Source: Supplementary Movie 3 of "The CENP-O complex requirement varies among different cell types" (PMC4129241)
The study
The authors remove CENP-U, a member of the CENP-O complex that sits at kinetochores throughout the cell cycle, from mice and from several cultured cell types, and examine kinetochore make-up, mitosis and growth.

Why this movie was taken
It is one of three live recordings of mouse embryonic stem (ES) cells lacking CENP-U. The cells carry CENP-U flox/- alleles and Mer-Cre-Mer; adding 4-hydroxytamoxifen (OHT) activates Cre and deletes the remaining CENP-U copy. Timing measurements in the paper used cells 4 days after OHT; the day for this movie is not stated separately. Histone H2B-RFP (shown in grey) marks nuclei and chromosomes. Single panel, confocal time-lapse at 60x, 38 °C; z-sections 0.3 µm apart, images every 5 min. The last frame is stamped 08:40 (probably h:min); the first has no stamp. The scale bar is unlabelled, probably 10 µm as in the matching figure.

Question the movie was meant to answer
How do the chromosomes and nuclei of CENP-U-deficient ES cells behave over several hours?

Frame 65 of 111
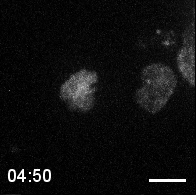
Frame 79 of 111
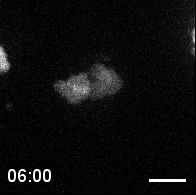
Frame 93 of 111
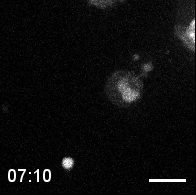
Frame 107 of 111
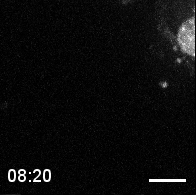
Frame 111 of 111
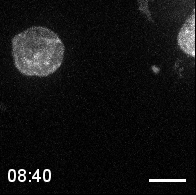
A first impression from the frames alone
A daughter probably dies in interphase hours after an apparently completed mitosis. Frames: sisters separate at 00:40 without a long arrest and nuclei re-form. The daughters stay in interphase until about 07:00, then one chromatin half appears as unequal lobes (07:05) and collapses into bright balls (07:20 onward). Knowledge: unequal smooth bright balls are typical of apoptosis, and kinetochore defects more often draw attention through mitotic arrest or death in mitosis. Inference: the lethal step after CENP-U loss in ES cells may come after mitosis, for example as a response to small missegregation, with arrest bypassed. Identity across the jump at 07:00-07:05 is probable, not proven, and light stress, culture stress or Cre toxicity could also kill the cell.

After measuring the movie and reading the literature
Cell dies hours after an imperfect division
In the one recording that runs long enough, a mouse stem cell lacking CENP-U divides with a stray chromosome, and about six hours later nuclear material that very probably belongs to its daughters breaks into bright clumps typical of cell death, as the authors themselves reported.

One division in one movie was followed long enough, and it ended in one probable death. The decisive tests, an untreated or rescued movie and a caspase or p53 marker, are not in the supplied files, so cause is untested.

The first reader asked whether a CENP-U-deficient stem cell dies in interphase, hours after a mitosis that seemed to work. Chromosomes scatter at 00:00, form a ring with one chromosome outside it at 00:20, and part by 00:40 with material left between the masses. The division was completed but not clean. Its length, about 40 minutes, is close to the paper's average for deleted cells, 43.9, against 27.8 without deletion.

The daughter nuclei stay in contact for over six hours, linked from frame 17 to 91 with steps below 30 pixels. Their chromatin stays decondensed: the ratio of bright to median pixels exceeds 2.5 in only 2 of 74 frames, once because a foreign bright ball touches the pair. From 07:10 it exceeds 3 in 8 of 8 frames, and very bright pixels appear. The same measure detects the anaphase chromosomes. Area also falls, but overlapped interphase nuclei can look as small, so that proves nothing. The unequal smooth balls in a faint halo look apoptotic (established knowledge).

Identity is the weak link. Between 07:00 and 07:10 the object moves 70 and then 63 pixels, over twice any earlier step, while edge cells stay within 3. At 07:05 a smooth nucleus sits beside the lobed cluster, then leaves. It may be a surviving sister or a passer-by. I put 85% on the dying chromatin including a daughter.

The other two movies show stray chromosomes but stop within half an hour of anaphase. Wild-type stem cells given OHT grow normally while flox/- cells stop at day 4, which argues against OHT toxicity in the population, but Cre, light and culture stress remain possible for this cell.

The source paper already says this. Fig. 4 carries the conclusion in its title, panel A(c) prints this cell, and the text cites this movie for sudden interphase death and proposes a weak checkpoint and mitotic damage. The figure omits the frames where the track breaks, and its clock starts 20 minutes after the movie's. Later papers report death after missegregation in HeLa cells, mouse neural progenitors and human pluripotent cells. The finding is real but not new; near-simultaneous sister death is the only fresh possibility, and this recording cannot establish it.

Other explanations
1. A different dying cell drifted in while the pair floated off: about 15%. For: broken track; other cells and debris pass through (frames 32-42, bright ball at frames 92-97). Against: no second cluster is seen approaching; cluster peak brightness at frame 92 (125) is near the pair's (139) at frame 91.
2. Light, culture or Cre toxicity as the cause: cannot be excluded for this cell. Against: +/+ ES cells with OHT grow normally, so OHT alone is not lethal, but the figure does not say whether those cells carry Mer-Cre-Mer; CENP-U-null MEFs with ERT2-Cre grow well, another cell type. For: Cre-linked DNA damage and apoptosis in other tissues (abstracts only); dead cells or debris in movies 2 and 3.
3. A second mitosis: under 3%. Smooth separate balls, no arms or plate, persisting about an hour.
4. Focus or display artefact: unlikely. Neighbours keep their look during the collapse; the real dim episode is at frames 46-48.

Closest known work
Nearest: PMC4129241 (source, opened): same cell, same conclusion, same proposed cause. What is left as new: only that the published sequence skips a break in tracking, and that one or both sisters may be dying.
PMC4506520 (opened by passages): CENP-E loss with weakened checkpoint; p53-mediated post-mitotic apoptosis after missegregation. Same sequence; different protein and cell type (HeLa imaging), mechanism tested.
PMC6565622 (opened by passages): Knl1 deletion in mouse neural progenitors; missegregation, DNA damage, p53, apoptosis. Same logic in tissue.
PMC11789280 (opened by passages): reversine-treated human iPSCs; lagging chromosomes, then DNA damage and apoptosis, population level.
PMC6411485 (abstract only, not opened): human pluripotent cells die rapidly on prometaphase arrest; differs in that death follows arrest.

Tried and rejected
Integrated intensity to count dying nuclei: display saturates and the projection method is unknown. Area as a death sign: overlapped interphase pairs reach the same value. Lobe counting: noise gives false peaks in interphase (10 at frame 57 includes neighbours), used only for frame 92. Largest-object tracking jumped to the edge cell at frames 101, 103, 104, so nearest-object linking was used. Stage jump and focus loss at 07:00-07:10: tested and rejected. Movies 1 and 2 end too early to score death.

